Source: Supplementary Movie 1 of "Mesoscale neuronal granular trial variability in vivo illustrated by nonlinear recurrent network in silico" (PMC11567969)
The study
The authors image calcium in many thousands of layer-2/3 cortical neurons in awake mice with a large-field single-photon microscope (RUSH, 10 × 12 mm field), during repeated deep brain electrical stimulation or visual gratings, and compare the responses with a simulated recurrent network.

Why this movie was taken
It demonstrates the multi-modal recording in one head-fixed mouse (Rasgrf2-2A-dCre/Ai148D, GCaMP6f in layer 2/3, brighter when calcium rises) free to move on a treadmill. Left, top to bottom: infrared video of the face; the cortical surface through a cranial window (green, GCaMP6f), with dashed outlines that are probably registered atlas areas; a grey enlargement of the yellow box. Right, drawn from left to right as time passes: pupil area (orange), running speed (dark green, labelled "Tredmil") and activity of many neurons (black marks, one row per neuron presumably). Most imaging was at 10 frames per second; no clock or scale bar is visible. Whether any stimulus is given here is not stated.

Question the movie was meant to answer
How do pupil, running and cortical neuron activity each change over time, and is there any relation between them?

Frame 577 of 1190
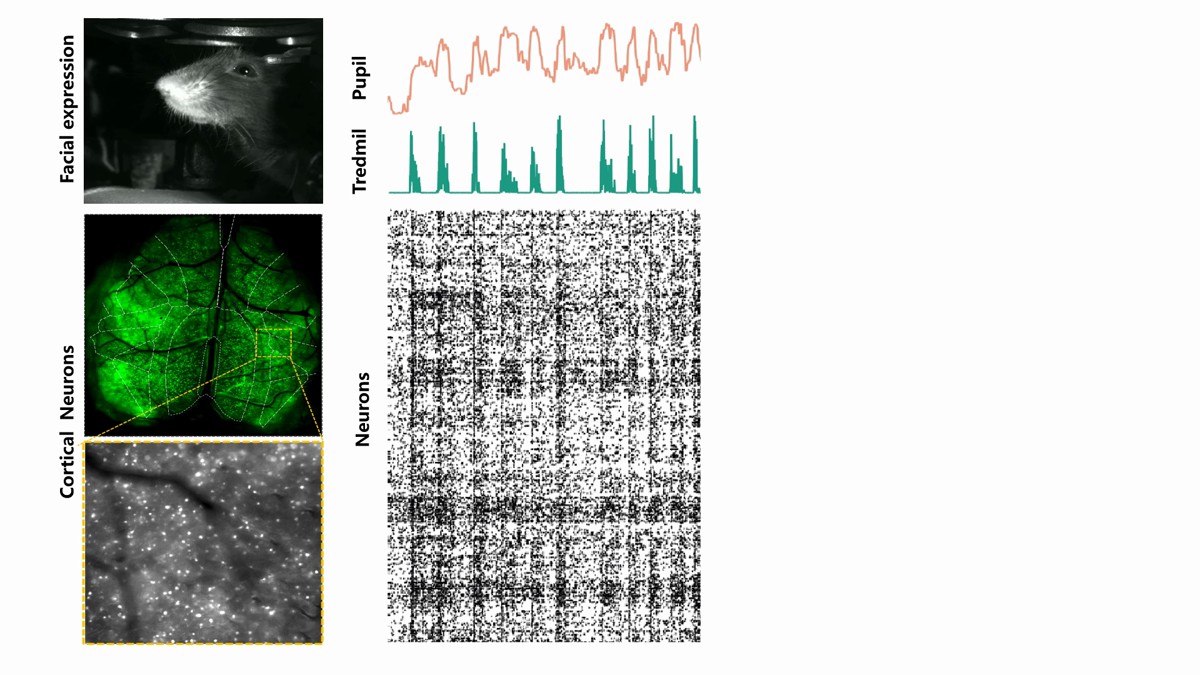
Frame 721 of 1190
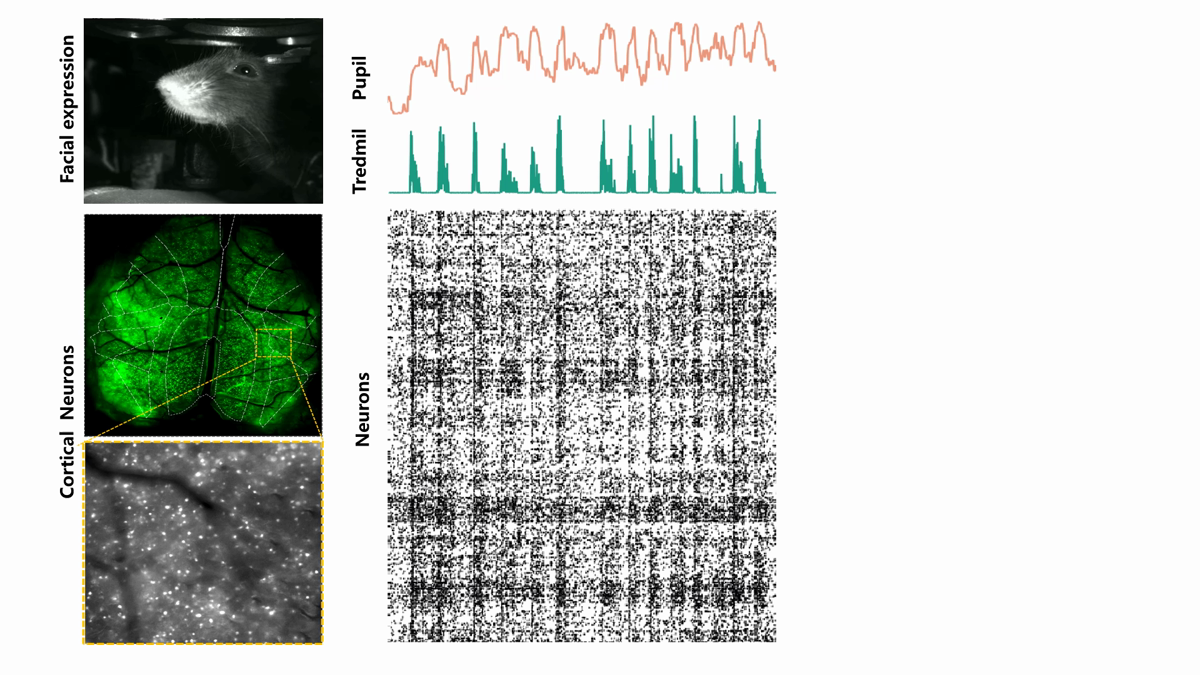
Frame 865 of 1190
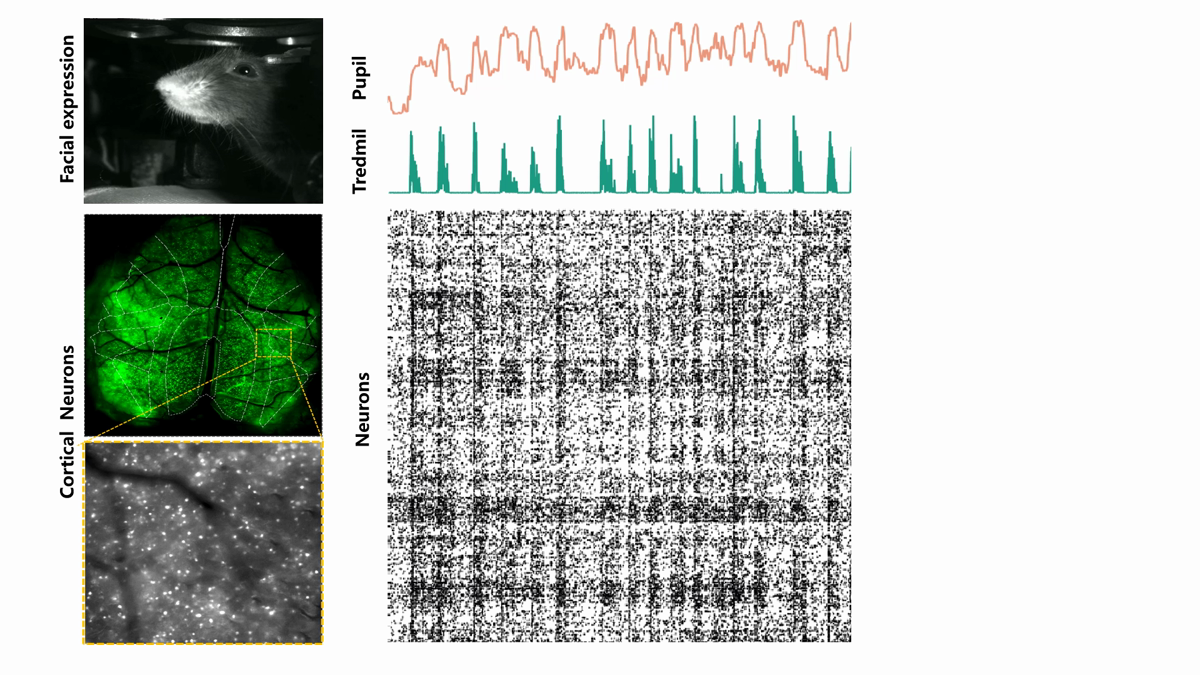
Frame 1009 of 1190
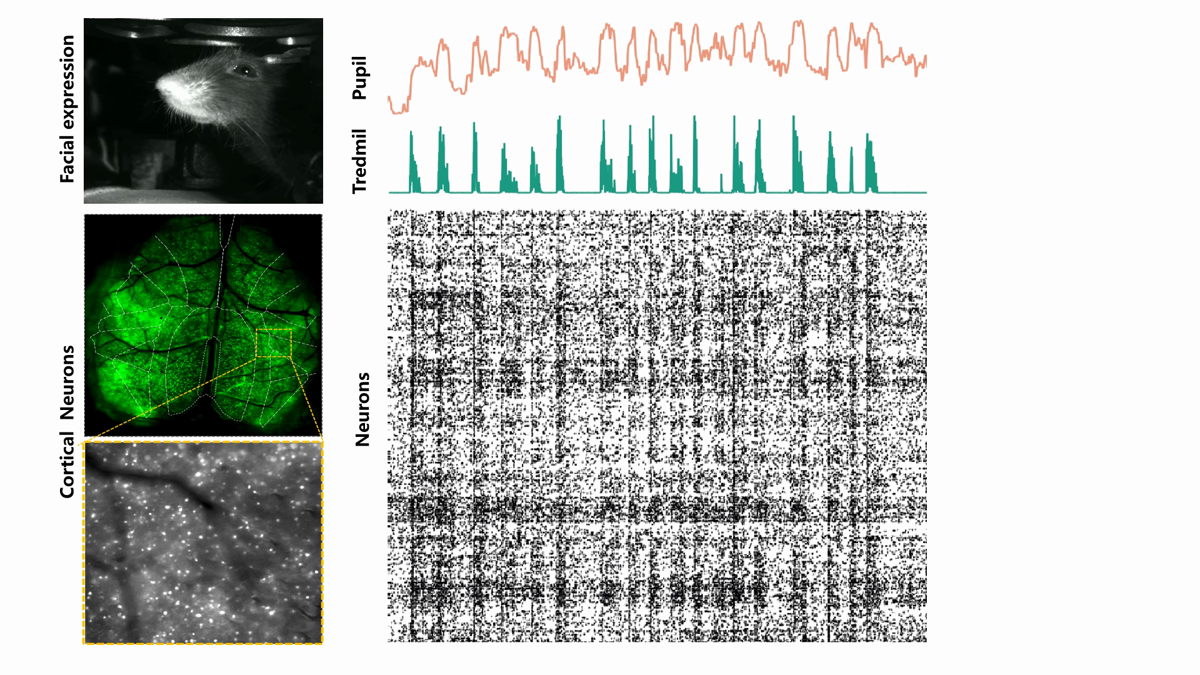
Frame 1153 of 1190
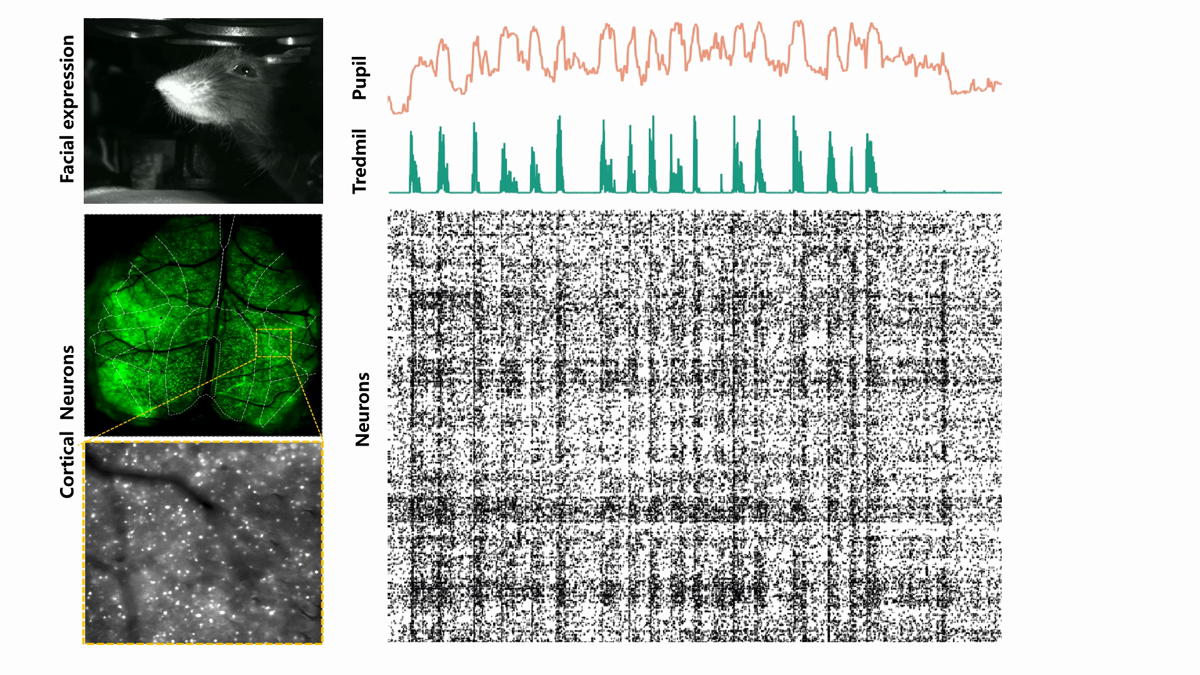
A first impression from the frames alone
Population-wide burst at rest, as broad as at some running bouts. Seen: after running stopped near frame 917, a smaller burst was followed near frame 1045 by a column across about two-thirds of the rows, with only a tiny treadmill deflection and slight pupil widening. A second burst after the third bout, with the treadmill still, is an earlier comparable event. Known: whisking and facial movement alone can engage cortical neuromodulation in mice. Inference: running may be just one trigger of a shared network event that can also be released by small movements or internally. A whisker sweep fits the large burst only after correcting for the video's lead. Brain motion or an unstated stimulus could also produce a column.

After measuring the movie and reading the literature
Broad cortical burst coincides with a whisker movement
While the mouse sat still, about two-thirds of the displayed cortical rows became active together once, and after correcting a growing clock error between the face video and the traces this coincides with a short whisker and snout movement and a tiny treadmill jolt.

What cannot be tested should come first. Both cortex panels are one still image, so brain motion, neuropil and vessel signals at the event are invisible. No stimulus times are drawn. The face video and the traces are not on one clock.

The reader nevertheless saw a real event, once. In the final rest a raster column drawn near frame 1044 reaches density 0.58 against 0.26 ± 0.05 when the wheel is still. Two-thirds of the rows take part, as many as in several running bouts and fewer than in the strongest. The treadmill trace moves by two pixels; the pupil widens slightly and then narrows. The reader's second example, after the third bout, starts before wheel and snout have settled and does not count as rest.

The event is not free of movement. The video's lead grows from about 7 to about 20 frames. Fitted on the running part alone (r=0.91), the map places the column on a whisker sweep and snout movement at face frames 1019-1030. It is the largest facial movement at rest, as large as in running bouts; the paws hardly move. Three of four rest columns above 2 SD coincide with a snout movement.

The converse is weak. Of 11 snout movements at rest, 4 have a column above 2 SD and 1 a broad one; movements of 7.2, 5.8 and 7.8 have none. Snout peaks come slightly after the column peaks in 3 of 3, and in the main event both rise within a pixel, so the order is open. Snout motion follows density strongly in the final rest (r=0.75), but without the event the support is modest (0.53 against a shifted maximum of 0.43), and a wrong lag fits as well. A model of snout and treadmill under-predicts the column.

So 'broad activity can accompany a small movement without running' is supported by one broad event. 'Released internally' is neither shown nor excluded. 'A shared network event' is untested, because row patterns do not repeat even between running bouts. Crosstalk, which the authors concede, and a hidden stimulus, as in Fig. 1b, remain possible.

The paper states only general synchrony; the figures that I opened do not treat facial movement. Twitches without locomotion, with wheel jolt and small pupil dilation, are described in PMC13326863; distributed cortical correlates in PMC11136495 and PMC9512619; neuromodulatory axons in PMC10238096. Nothing is established as new. The practical lesson is to re-time the movie's face panel before using it.

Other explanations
1. Internal network event that itself leads to the twitch, or partly independent of movement (~10%). For: column peaks precede snout peaks by 2-4 px in 3 of 3; density exceeds the model; 7 of 11 rest snout movements had no column. Against: the only broad column falls on the largest movement at rest. A column with no movement at all is shown at most weakly (x=937, 0.36). 2. External trigger (unstated stimulus or sound) driving both (~7%). For: Fig. 1b shows columns under claustrum stimulation with pupil rise and tiny speed deflections. Against: no stimulus row, and no timing sign of one; without a clock it cannot be excluded. 3. Brain motion, neuropil or haemodynamic crosstalk as the main cause (~8%). For: the paper concedes crosstalk in single-photon imaging, and the largest movement gives the largest column. Against: registration, ring-background CNMF-E and a classifier were applied; snout movements of 7.2 and 7.8 gave no column. Not testable here. 4. Drawing or normalisation artefact: unlikely; the column was drawn live and rises and decays over neighbouring pixels.

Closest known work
Nearest: PMC13326863 (opened): brief whisking bouts without locomotion are whole-body twitches that the wheel sensor registers, with a small pupil dilation (5% against 27% with locomotion) and activity in a subset of auditory-cortex neurons. Same: the behavioural signature. Differs: one area, two-photon. PMC11136495 (opened): pan-cortical two-photon imaging; 'twitch', 'whisk' and 'walk' epochs align with distributed neuron groups, partly different ones. Same: cortex-wide cells with behaviour. Differs: heterogeneous groups, authors call the motif part preliminary. PMC9512619 (opened): fidgets; about 47% of visual-cortex neurons active, phasic or depressed. PMC10238096 (opened): acetylcholine and noradrenaline axons across dorsal cortex differ between stationary, whisking (twitching or whisking) and walking states; axons, not layer-2/3 cells. PMC5105162 (abstract only). Left as new: nothing established; one single example of a broad column in a layer-2/3 cortex-wide raster.

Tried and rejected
Constant video lead: rejected (best lead 9 frames in the first half, 15 in the second, r=0.78 overall against 0.91 with drift). Brain displacement and brightness test: void, static picture; the same frame-difference measure finds large change in Supplementary Movie 2. 'Shared network event' by row identity: fine-row correlation with running columns -0.18 to 0.25; smoothed -0.34 to 0.59, while late running bouts agree with each other at 0.33, 0.00, -0.02; undecidable from a thresholded, compressed raster. Arousal gating: weakened by 2 counterexamples. 'Burst follows the twitch': withdrawn, order not resolved. First trace-extraction script ran out of memory.

